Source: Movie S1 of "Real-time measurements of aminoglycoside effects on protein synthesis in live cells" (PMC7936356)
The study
The authors track single dye-labelled tRNAs in live Escherichia coli to measure how three aminoglycoside antibiotics (apramycin, gentamicin, paromomycin), which bind the bacterial ribosome, affect protein synthesis. They also follow cell growth under the drugs.

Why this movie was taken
It is a representative microfluidic growth experiment, without tRNA tracking. E. coli DH5α cells sit in 1,500-nm-wide cell traps of a PDMS chip at 37 °C, imaged by phase contrast with no fluorescent marker. Four labelled panels: Control (top left), Apramycin (top right), Gentamicin (bottom left), Paromomycin (bottom right). All start in rich defined medium (RDM) for about 30 min; the drug panels then get RDM with 100 µg/ml of the named drug for about 60 min, then drug-free RDM for about 6 h. The control gets RDM without drug throughout. Images were taken every 1 min; no clock or scale bar is visible in the first and last frames.

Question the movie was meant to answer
How do the cells in the traps grow before, during and after exposure to each drug, compared with untreated cells?

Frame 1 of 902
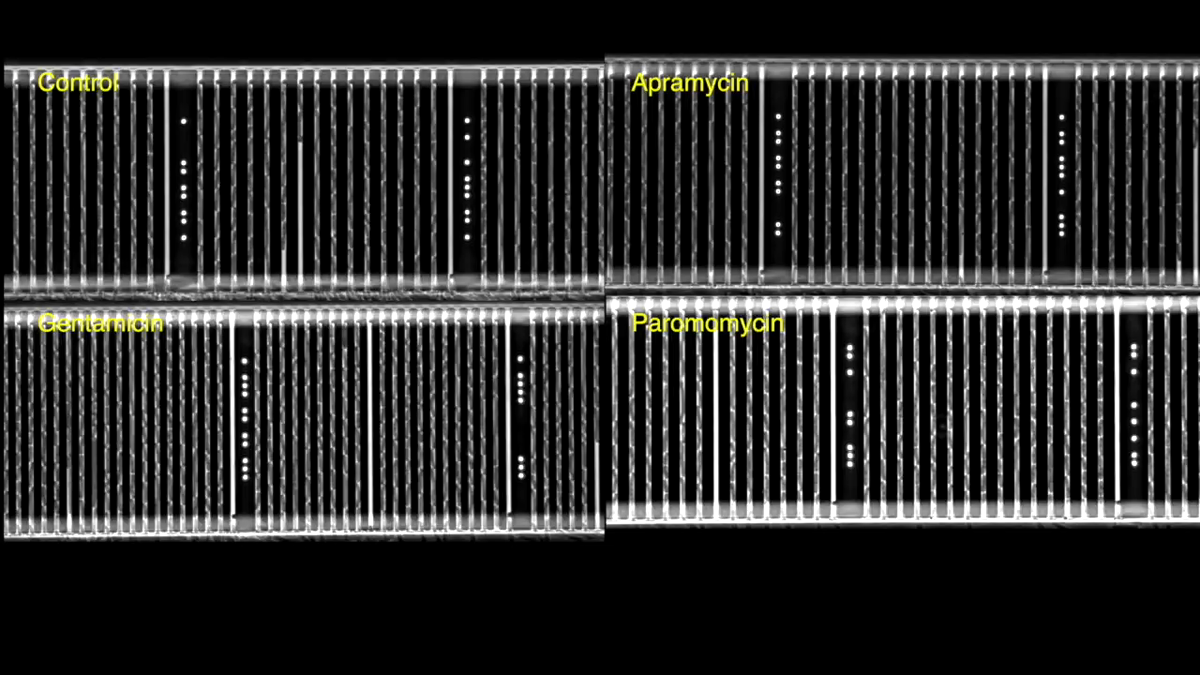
Each trap holds a lineage of *E. coli* that elongates and divides in single file. Growth there depends on ribosomes making the protein needed for new cytoplasm and envelope, with fresh RDM supplying amino acids and other precursors at 37 °C. In traps of this kind, dividing cells push their neighbours toward the open end and the surplus washes away, so a trap can stay full while its cells keep turning over.

The experiment will test this protein-driven growth. Apramycin, gentamicin and paromomycin are known from other work to bind the decoding centre of the small ribosomal subunit, where they can slow translocation and, to differing degrees, cause misreading. The washout then asks whether growth recovers once the drug is removed, which probably depends on how long it stays in the cell and how much damage it leaves.

At the start, before any drug, all four populations look alike. Phase contrast shows most traps packed with short rods, their boundaries forming a staggered pattern because the traps are slightly wider than a cell. A few uniformly bright traps appear to be empty, and some control traps are only partly filled. No filaments or obvious lysis stand out. The packing fits healthy prior growth, but one frame cannot give a growth rate.

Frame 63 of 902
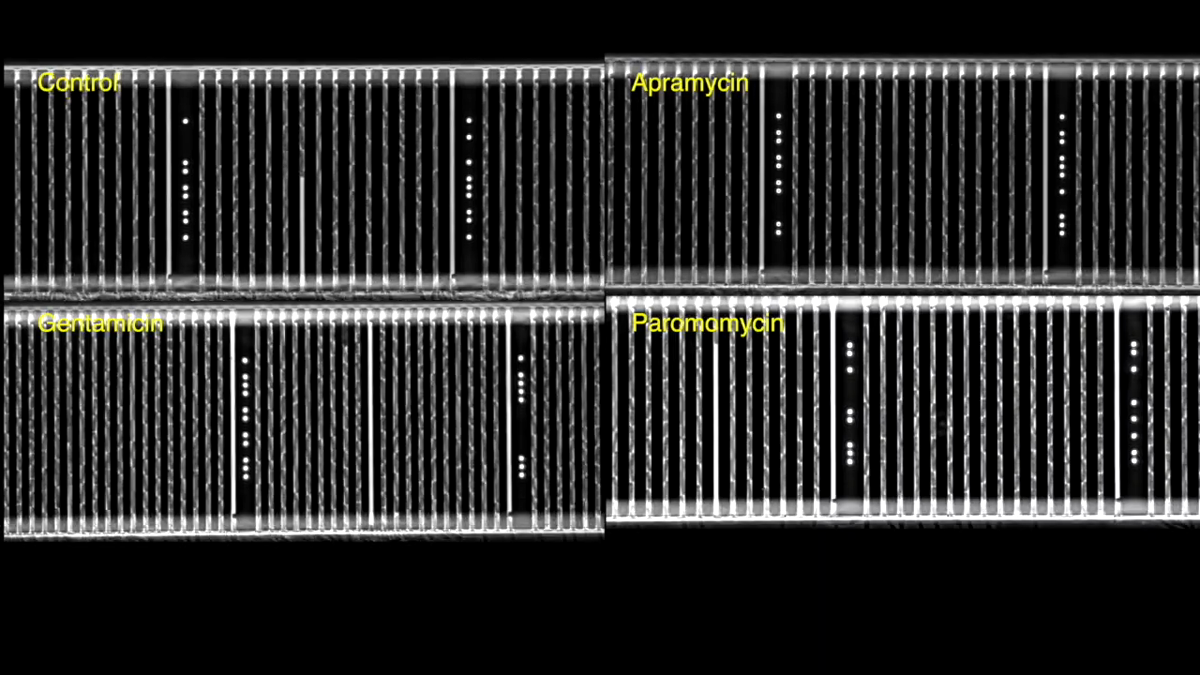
All four populations keep growing through the pre-drug phase, so their ribosomes are still supplying protein for new cell mass and envelope. In nearly every occupied trap of every panel, the cells near the open end are carried outward at about the same steady pace, as expected when each rod in the chain elongates and pushes the ones ahead. The stretching of whole columns corresponds to a doubling time of roughly 35–40 min if frames are 30 s apart. One partly filled control trap agrees: its column becomes about 1.6–1.7 times as long and advances faster late than early. Another control gap closes completely.

Not every cell contributes. In a nearly empty paromomycin trap, a short chain jumps forward once in the first few frames, probably by gaining a cell, and then keeps its length to frame 63, so those cells seem not to grow even before drug.

The 902 frames for a roughly 7.5 h protocol fit one image per minute with each image probably shown twice, that is about 30 s per frame. This moment is then near 31 min, around the planned drug switch. No filaments, lysis or stalling of the wider populations distinguish the drug panels yet.

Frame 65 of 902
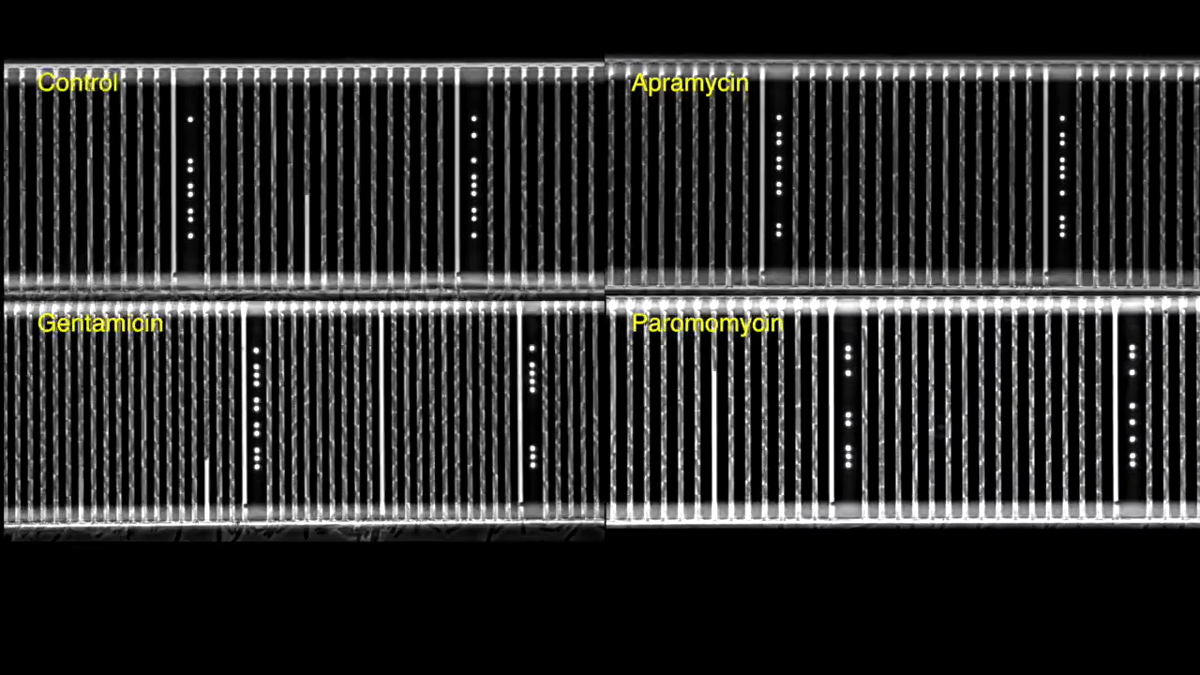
The cells pass through an unrecorded stretch of growth at the medium switch. Between these consecutive images, control and apramycin columns that can still be matched lengthen by about 20–25%, as does the partly filled control column. At the pre-drug pace that takes about 10 min, so imaging probably paused while medium was changed, and the field itself jumps at the same moment. Matched gentamicin columns lengthen by only about 13%. Their pause may have been shorter, or drug may already have been slowing them; the images cannot tell.

One short paromomycin chain nearly doubles its reach, but it had been static before the switch, so it more likely gained cells than grew. In the gentamicin panel, one previously full trap loses the cells nearest its open end. The remaining cells and neighbouring lineages look intact, so they were probably swept out by flow. Lysis by gentamicin would be expected to act more slowly and more widely. No panel shows a visible translation arrest in this single step.

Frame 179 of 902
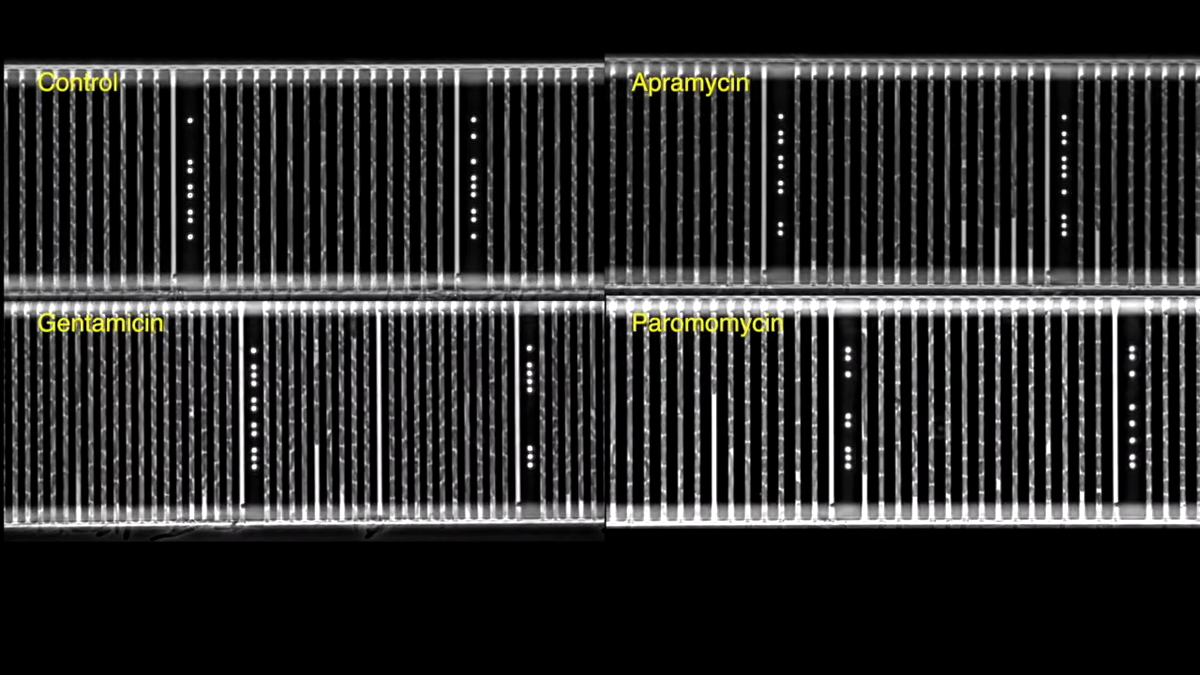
All three drugs bring cell elongation to a halt across their whole panels, probably because drug-bound ribosomes no longer supply enough protein for new cytoplasm and envelope. The stop is a gradual decline seen in almost every trap. At 30 s per frame, outward movement of gentamicin cells is already about half its pre-drug speed in the first 5 min of imaging after the switch and nearly zero by about frame 105. Apramycin and paromomycin cells reach half speed after about 8–10 min and slow to below a tenth only between about frames 115 and 135, with faint creep until about frame 165. Control cells keep about 80% of their early speed, and the partly filled control trap is full by about frame 105, so medium flow alone does not explain the arrest. The decline probably combines drug uptake with the dwindling output of ribosomes not yet blocked; different drug arrival in each chip could also set the order.

Gentamicin cells nearly refill the trap that lost cells at the switch, then halt just short of its open end by about frame 105. Another gentamicin gap, opened by frame 103, hardly closes. In the longest paromomycin gap, the chain advances mainly in one jump near frame 73, so it probably gained a cell. Several apramycin traps develop lasting gaps. Most arrested cells remain intact rods, which does not show viability.

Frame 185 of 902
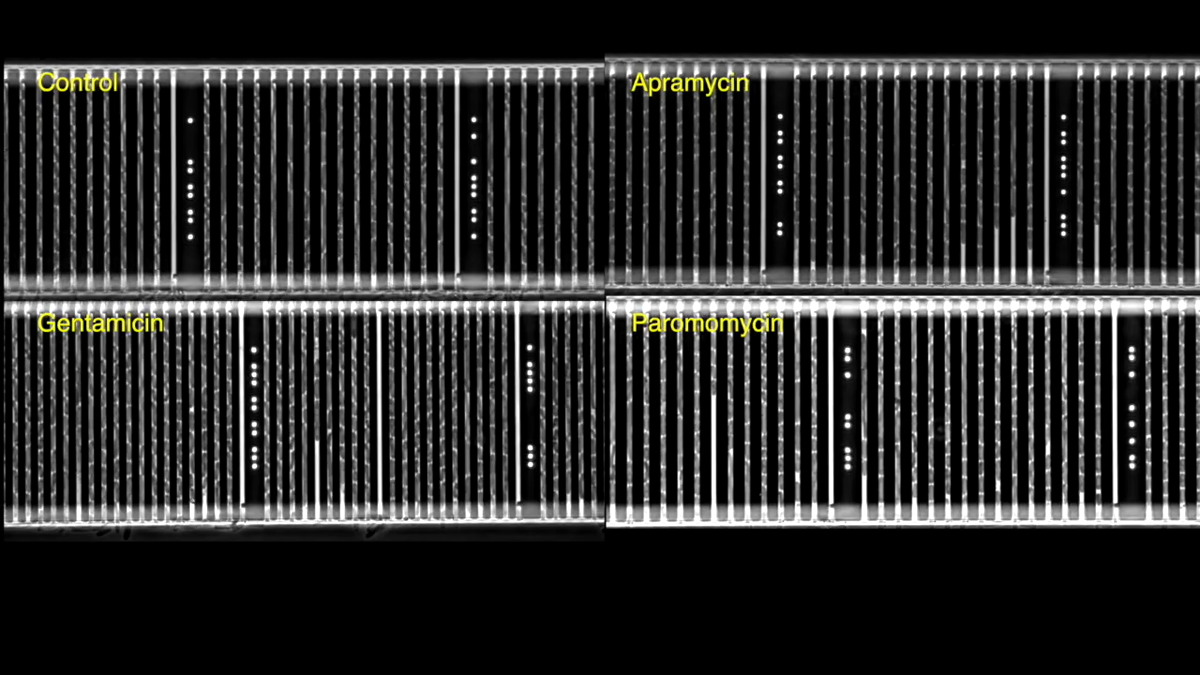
The drug-treated cells remain arrested, even though the interval falls around the planned washout by frame count. In all three drug panels the cells near the open ends show essentially no outward movement, in packed traps as well as in those with gaps. If the frames are about 30 s apart, roughly 3 min passed. Cells growing at the pre-drug pace seen in this movie would have lengthened their columns by about a twentieth, and the control cells do move outward by that order, so growth would have been detectable. Small shifts at the apramycin gaps could be cells sliding or washing out.

Nothing here marks the moment the drug left, so this cannot yet test recovery. Even if washout has begun, a lag would be unsurprising: drug inside the cells must leave or be diluted, ribosomes must be freed, and damaged protein probably replaced. The rods remain largely intact, with no new widespread lysis.

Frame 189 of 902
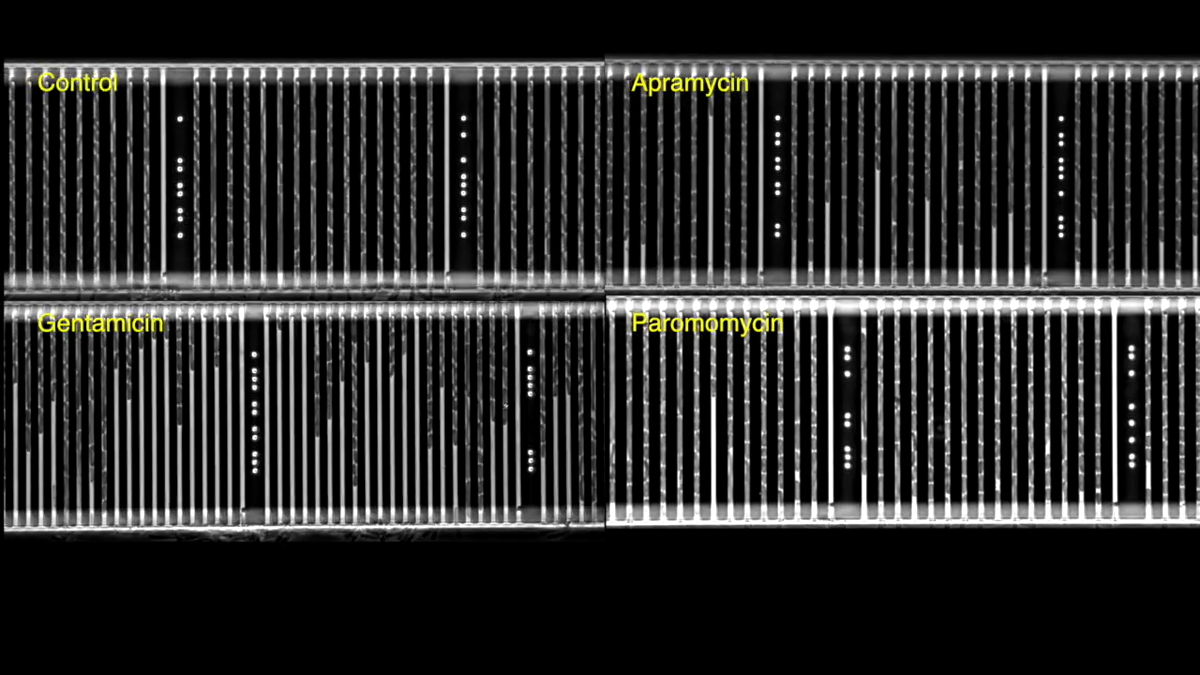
The gentamicin lineages abruptly lose many of their cells, most likely swept out as the medium is switched to drug-free RDM, not killed by lysis. Cells disappear from the open-end side within two frames, leaving intact rods at the closed ends of many traps and emptying others. Those columns then hold their length, and a column that already had a gap keeps nearly the same front throughout. Lysis would more likely leave ghosts or scattered gaps. Apramycin cells are lost similarly but less extensively, one frame later, while paromomycin traps change little and control traps remain full.

These differences need not reflect drug potency, since flow disturbance could differ between chips. Arrested cells probably also press less firmly on their neighbours, making columns easier to dislodge.

No recovery is visible yet. The surviving columns now face open space, so any regained protein synthesis that supports elongation should show as an advancing front.

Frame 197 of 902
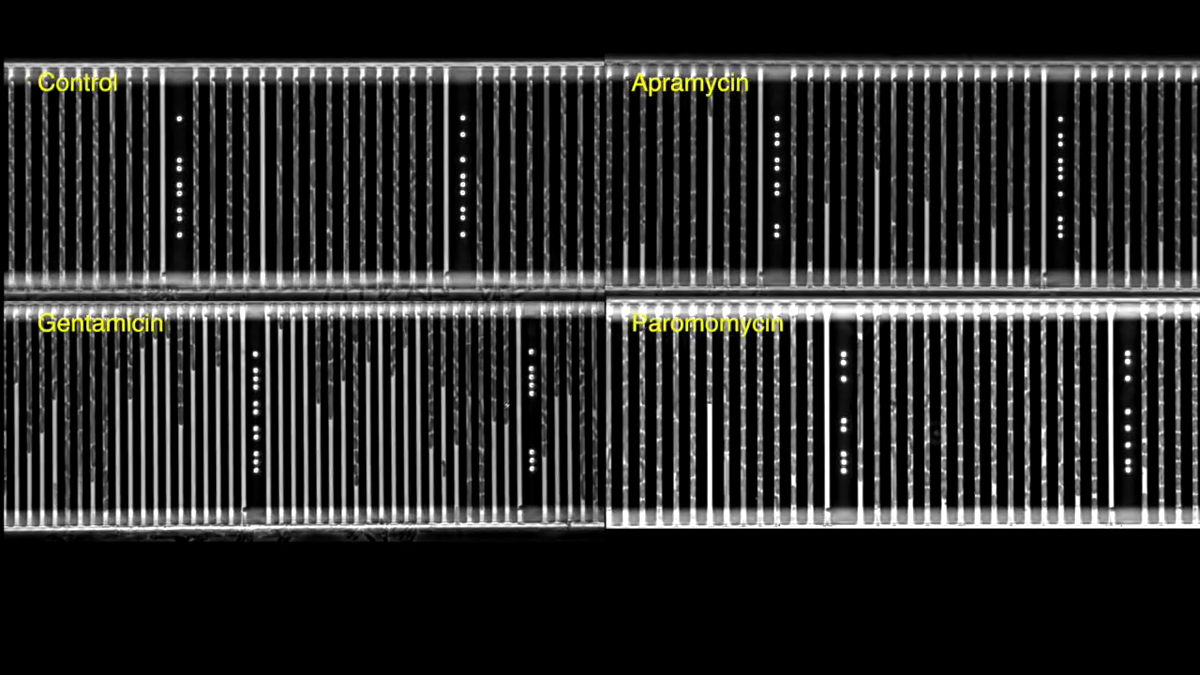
The drug-treated cells are still not elongating, so any drug-free medium has not yet restored enough protein synthesis for measurable growth. At about 30 s per frame, roughly 4 min passed, in which cells growing at the pre-drug pace would lengthen their columns by about 8%. The cells near the open ends of apramycin, gentamicin and paromomycin columns show no net outward movement, and the spacing of their boundaries is kept, so there is little elongation or division inside the packed chains either. Control cells keep moving outward, somewhat slower than at the start. The paromomycin field shifts only between frames 195 and 199, after the other panels, so its medium change may have come a few minutes later. Retained drug and slow ribosome recovery could both contribute.

One control lineage vanishes from its trap between frames 195 and 197, leaving it apparently empty while its neighbours stay full. Its cells were probably expelled as a chain, since no remnants are visible. Untreated cells can therefore be lost too, which weakens my suggestion that arrest makes columns easier to dislodge and confirms that cell loss alone does not measure drug killing.

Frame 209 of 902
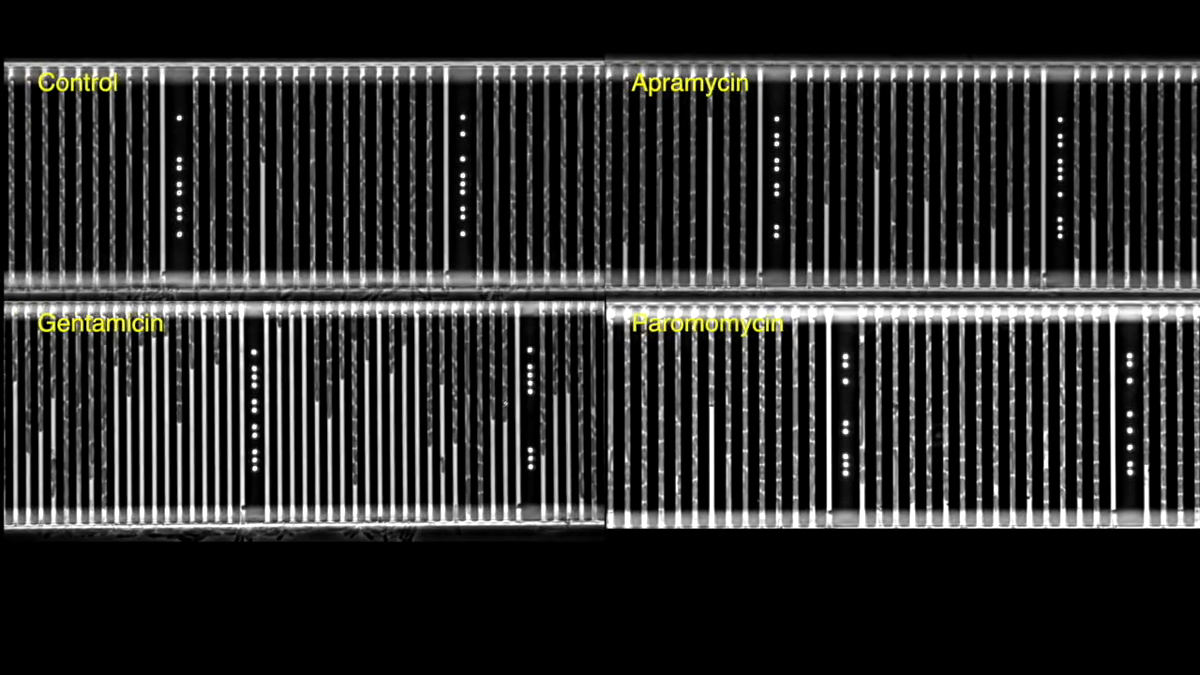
The untreated cells keep making new biomass while the drug-treated cells remain arrested. The control trap that had just emptied abruptly regains a short chain by frame 199, far too fast for growth. Cells probably entered from the channel and were carried to the closed end by flow. Until frame 207 that chain lengthens smoothly by about a tenth, broadly what elongation in RDM gives over about 4 min. It then gains almost another third in a single step by frame 209, so more cells were probably carried in behind it.

The gentamicin cells provide the clearest contrast: columns with ample free space hold their fronts. Apramycin gaps also persist, and paromomycin cells show no outward movement. Lack of space therefore cannot explain the arrest. If the drug-free medium has arrived, retained drug or slow recovery of translation probably still limits growth. The surviving rods remain intact, but this does not show whether they can resume growth.

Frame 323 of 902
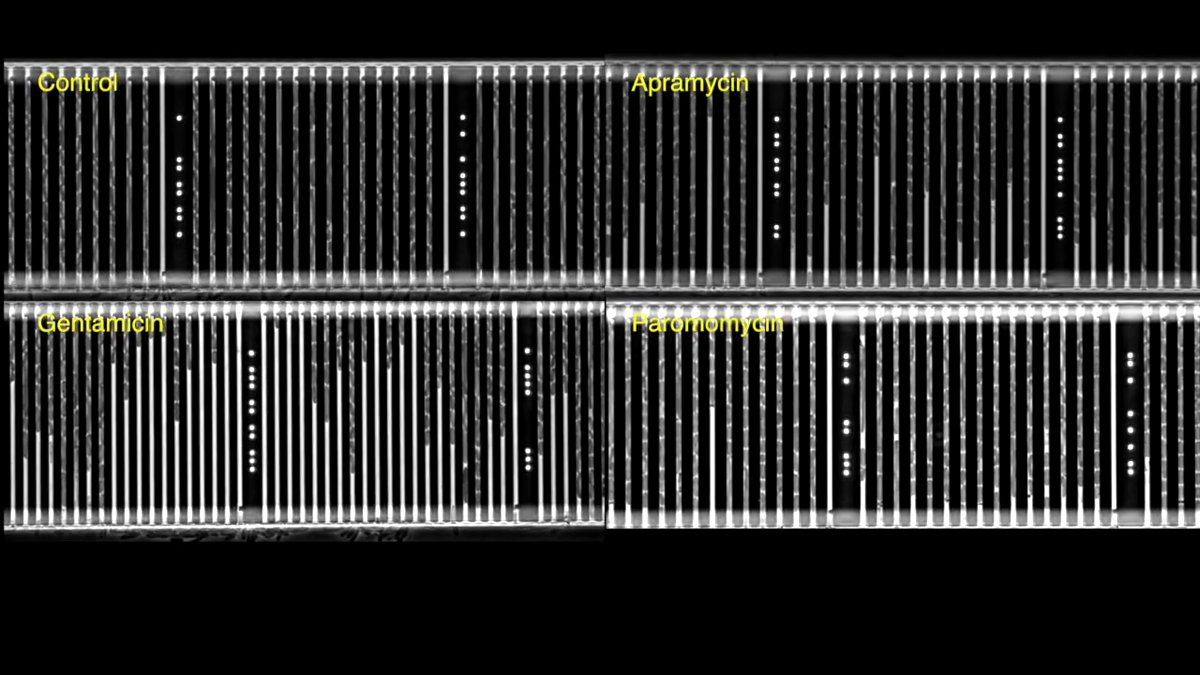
The drug-treated cells stay arrested well past the apparent washout: about 57 min pass here at 30 s per frame, time for about one and a half doublings at the pace seen before drug. Their columns now begin to contract instead. Boundaries that can be followed through the interval draw toward the closed end, typically by about 2% of column length in apramycin and paromomycin and 1% in gentamicin. Because neighbouring boundaries move together while cells are retained, slow shrinkage or closer packing of the rods fits better than loss from the open end alone. Some apramycin columns also lose whole stretches, probably washed out. Most remaining cells still look like intact rods. So sustained arrest now looks more likely than a short recovery lag, through retained drug or damage from misread proteins; phase contrast cannot separate dormant cells from dead ones.

The reloaded control chain fills its trap by about frame 240, elongating smoothly between several sudden jumps that probably mark further cells arriving. Other control lineages slow: brisk outward movement falls from about 23 of 31 traps near frame 179 to about 16 of 30, and a few become static. The untreated comparison is therefore mixed.

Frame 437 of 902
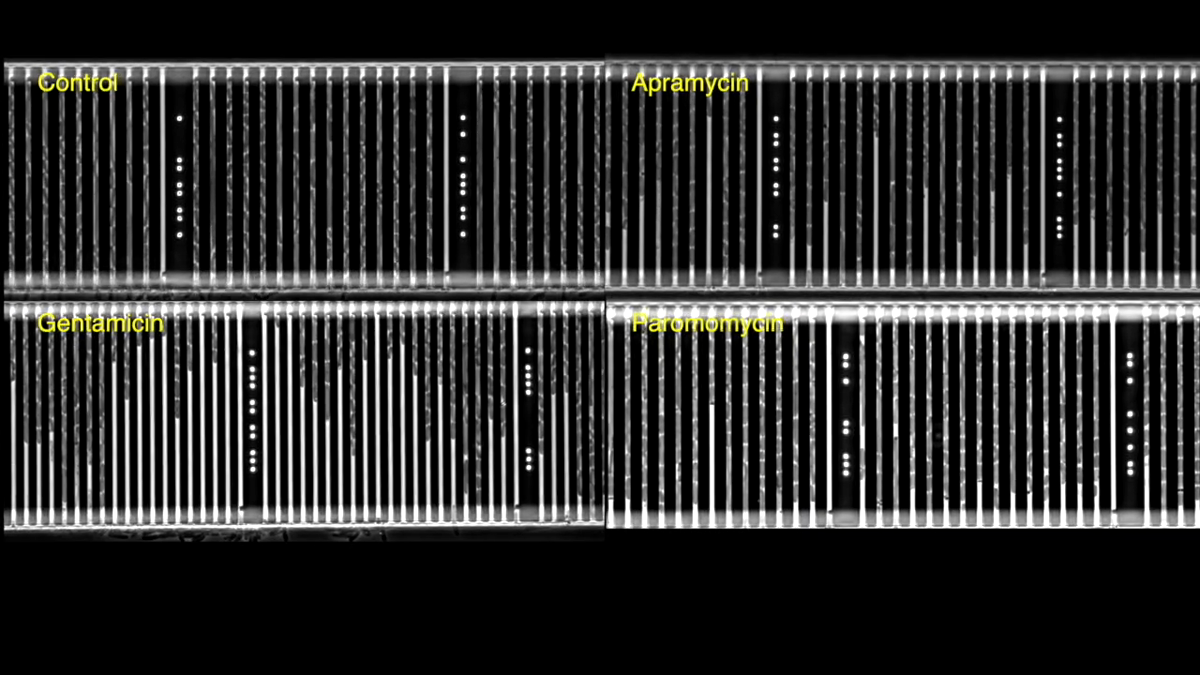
The drug-treated cells still do not resume growth, roughly 2 h after the apparent washout if frames are 30 s apart. Their columns keep contracting, typically by about another 3% in apramycin and paromomycin and about 1% in gentamicin. One long gentamicin column shortens by about a tenth in small steps that slow late in the interval. Rods drawing in together across most traps makes shrinkage a general response, perhaps through lost turgor or envelope leakage. In other work, kanamycin-treated E. coli take up propidium iodide, a sign of membrane damage [PMC7406350], but phase contrast cannot show that here, and closer packing remains possible.

Empty gentamicin traps gain chains abruptly, one near frame 343 and a longer one near frame 423. Growth cannot do this so quickly, so cells were probably carried in from the channel; this is not evidence of recovery.

About a third of control lineages have also become static by now, although about half still push cells outward as fast as before. The drug arrest differs in being complete and in having set in within about half an hour or so of exposure, when nearly all control traps still moved. Retained drug or lasting damage remains the likely cause of it.

